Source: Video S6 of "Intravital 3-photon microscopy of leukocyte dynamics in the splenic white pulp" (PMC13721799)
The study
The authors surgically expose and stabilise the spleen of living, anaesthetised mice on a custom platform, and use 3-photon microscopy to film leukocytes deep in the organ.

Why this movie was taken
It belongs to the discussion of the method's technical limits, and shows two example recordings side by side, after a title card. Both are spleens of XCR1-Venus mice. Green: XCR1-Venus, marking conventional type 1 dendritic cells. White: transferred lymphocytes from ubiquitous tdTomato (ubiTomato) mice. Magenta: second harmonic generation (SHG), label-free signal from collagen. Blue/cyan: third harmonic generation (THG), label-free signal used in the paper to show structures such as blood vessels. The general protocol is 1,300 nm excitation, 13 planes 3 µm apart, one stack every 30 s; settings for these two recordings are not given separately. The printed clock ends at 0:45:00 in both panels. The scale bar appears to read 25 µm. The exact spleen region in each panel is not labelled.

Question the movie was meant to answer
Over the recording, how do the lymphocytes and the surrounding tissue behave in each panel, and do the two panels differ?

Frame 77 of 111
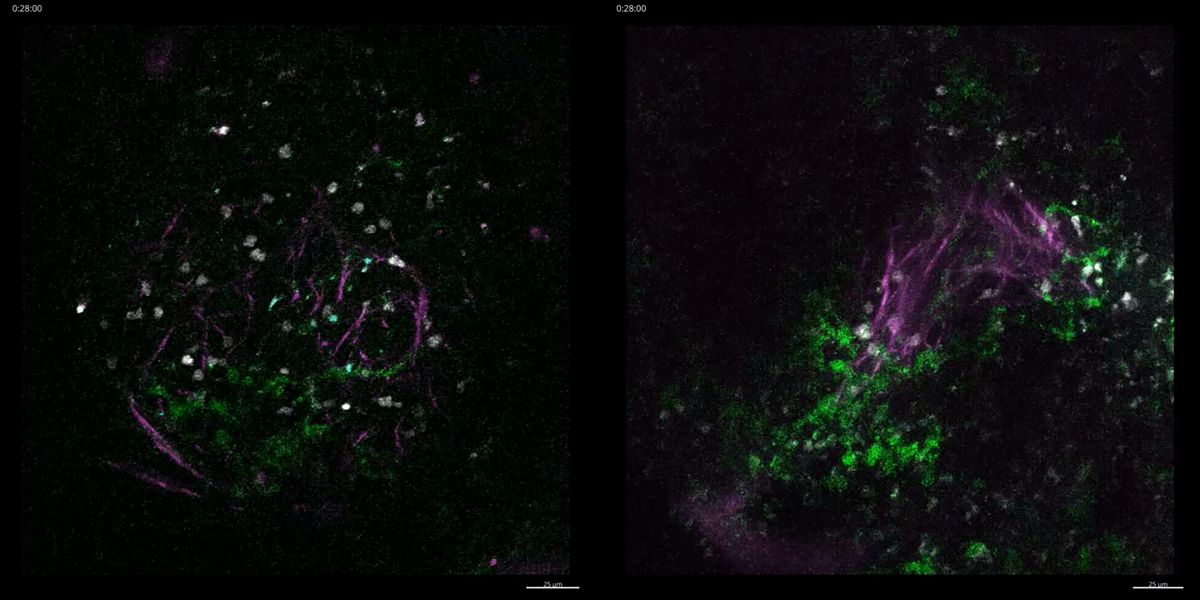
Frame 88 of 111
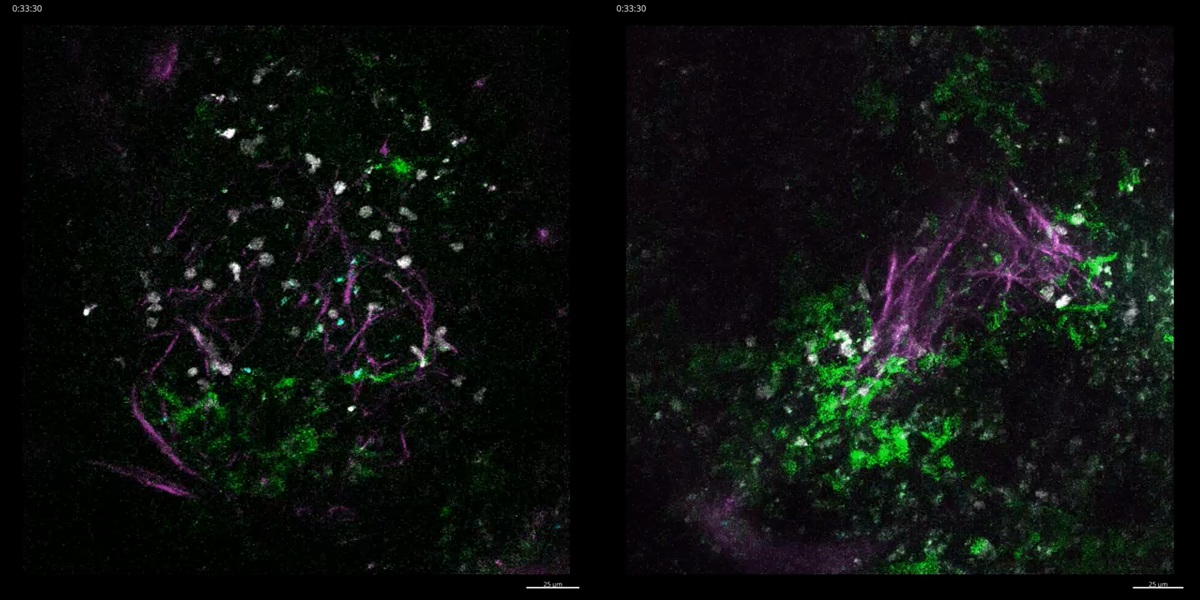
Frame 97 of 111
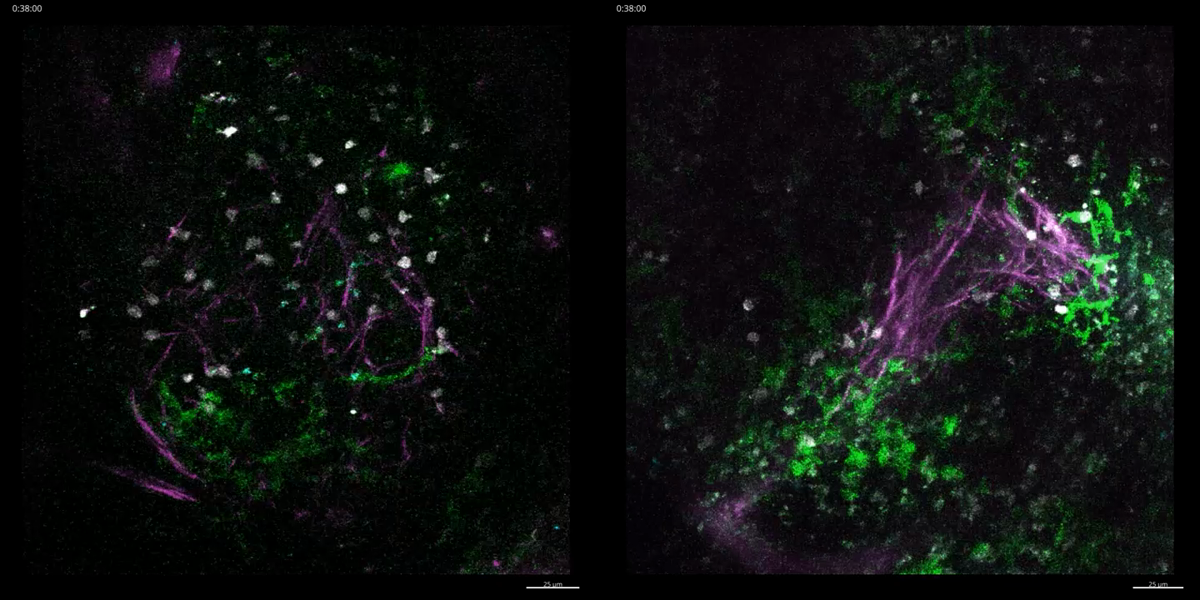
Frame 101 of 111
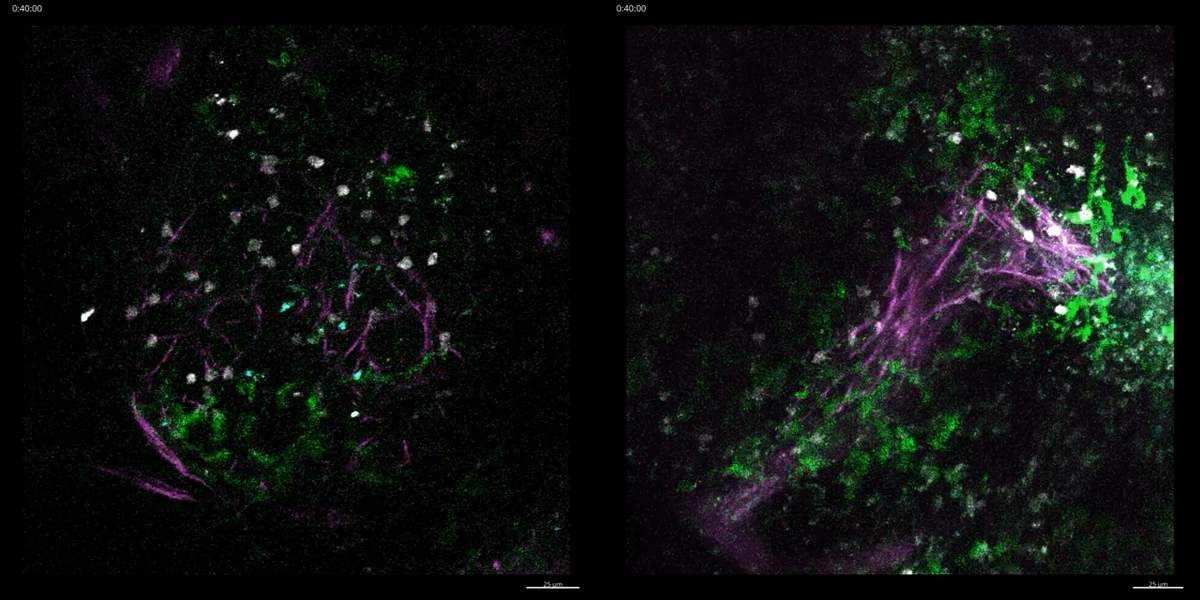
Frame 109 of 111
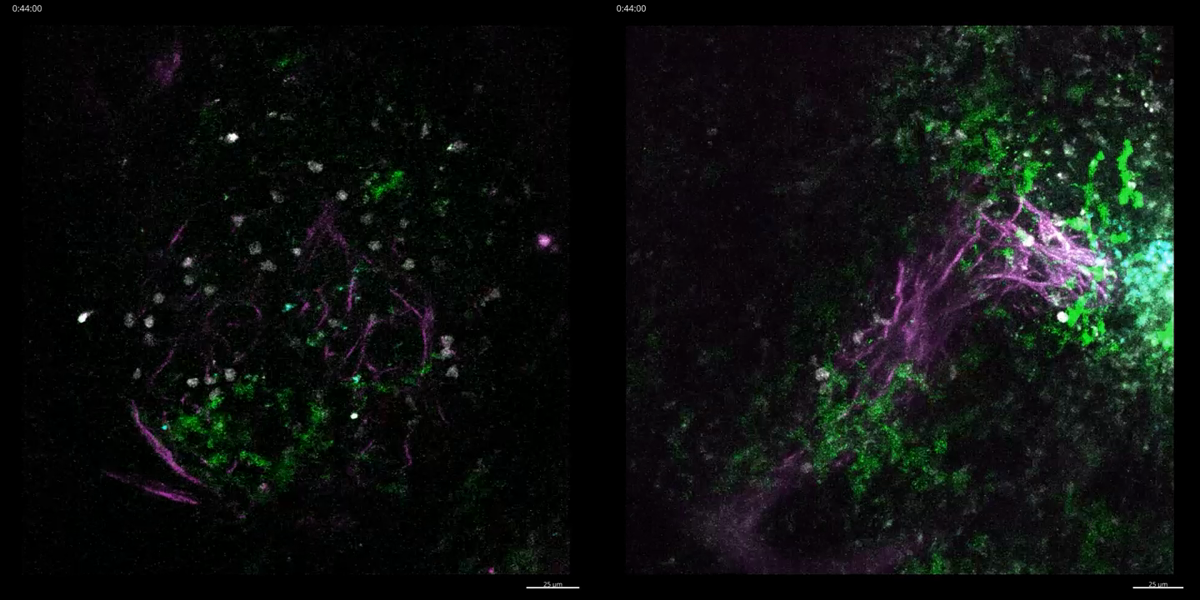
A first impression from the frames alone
Granular THG domain emerges in two steps and grows to the end. Frames: granular THG appears around 28:00-31:00, levels off, then climbs from 38:00 to become a dense field abutting the collagen. Known: haemoglobin enhances THG of red cells near this excitation, as cited in the notes. Inference: red pulp or a sinus enters view, or local blood volume rises. Packed, slow red cells would make persistent grains; freely flowing cells should not keep their pattern over 30 s. Autofluorescent red-pulp macrophages could contribute, because other channels brighten there too.

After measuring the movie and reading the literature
Blood-like grains appear as imaged spleen tissue shifts
In one spleen recording labelled 'tissue constriction', a packed patch of grains, possibly slow or stationary red blood cells, appears late at the edge of the view, most likely because the deforming tissue brings a different area into view or makes it easier to see.

What cannot be settled comes first. The movie is a colour composite without depth, spectrum, dye or power log, so neither red-cell identity nor the cause can be proved. The grains are also not private to THG: inside the patch, red and blue grain patterns correlate 0.99 early and still 0.90 at the end. This is one patch in one recording.

The time course is real. Cyan excess is flat to frame 75, holds at about 7 between frames 79 and 95, then climbs to about 40. Local cyan maxima go from 1 to 41, against 0-3 in a control box. But the first step is mostly green and white light. A confluent cyan field stands out only from about frame 104, when the blue-to-red grain slope is 1.2-1.3, against 0.97-0.98 in collagen.

Both steps are shared. Between frames 96 and 97, one 30-s stack, collagen, dendritic cells and cyan brighten together on the right while the left is unchanged. Lower-left dendritic-cell signal falls over the same step. Uniform power cannot do this alone; axial movement, tilt or altered optical access can. Collagen moves about 10 µm rightward, the wrong way for the patch to have slid in from that edge.

Some of the rise exceeds the shared gain: cyan 2.26-fold, registered collagen 1.12-fold, though collagen quartiles run 0.80-1.47. Neighbouring dendritic cells stay in place. A blood-rich layer may enter the stack, or blood may collect there; I cannot separate these.

Of 33 grains, 27 remained after 30 s and 19 after 2 min, with about 0.36 expected by chance. Empty tissue shows weaker but real persistence from processing, so this disfavours free flow without excluding it.

The paper presents this video as drift-related, phototoxic deformation and shows granular THG as a vessel in Figure 4A. Figures 3 and S2 do not show the event. The nearest print result is arrested red cells in over-exposed tumour vessels.

My commitment: displacement or altered optical access revealing another, probably blood-rich, area, 0.55; autofluorescence, bleed-through or photodamage, 0.22; in-place pooling or stasis, 0.13. Most likely ordinary, and of low interest.

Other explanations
1. Autofluorescent red-pulp cells, bleed-through, or cumulative photodamage fluorescence (about 0.22, raised after). For: R-B grain correlation 0.90-0.99 and rising R in the core; damage raises endogenous fluorescence (PMC4208781). Against: late grain slope B/R 1.16-1.29 exceeds collagen 0.97-0.98, and near-pure cyan pixels reach 1,756. Probably explains much of step 1, and may be mixed with the first explanation.

2. In-place pooling or stasis of red cells, from heat or compression (about 0.13). For: excess over collagen gain, stable neighbours, 19-27 of 33 grains kept over 0.5-3 min; 3-photon over-exposure arrests flow in tumour vessels (PMC8849342). Against: onset tied to shared optical steps; no flowing phase seen beforehand; slow packed cells are normal in red pulp (established knowledge); grains not THG-exclusive.

3. Global power, display scaling or processing (about 0.06). Against: left unchanged, lower-left falling. A channel-division autofluorescence correction, if used, could distort amplitudes.

4. Freely flowing blood (about 0.04): disfavoured by grain retention above the empty-tissue control, not excluded.

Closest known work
Nearest: PMC8849342 (opened by passages). 3-photon imaging of tumours; 2.5 min above the toxicity threshold turns flowing erythrocytes (THG) into arrested or absent ones. Same: label-free THG, high-energy infrared excitation. Differs: tumour, vascular dye, flow shown beforehand. Left as new here: only a late granular cyan field in one spleen recording, cause unproven.
PMC9879988 (opened by passages): 10-20-fold RBC THG enhancement near 1,240 nm. PMC4059650 (opened by passages): intravital RBC THG; flowing cells not followed with certainty between frames. PMC4208781 (opened by passages): rising endogenous fluorescence marks photodamage. PMC10761324 (abstract only): red-cell contacts in spleen by 2-photon. The spleen 3-photon THG search gave only the source paper as a direct match.

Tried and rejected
Sliding in from the right edge: rejected, collagen moves right. Uniform power or display change: insufficient, regions move oppositely. Splice or saturation: not seen. THG-exclusive grains: not supported. The flipped-image null for persistence (0.09-0.14) was too lenient; empty tissue gives 0.37-0.42. Venus as a gain reference after frame 99: rejected, probably display-capped. Failed scripts were rerun.

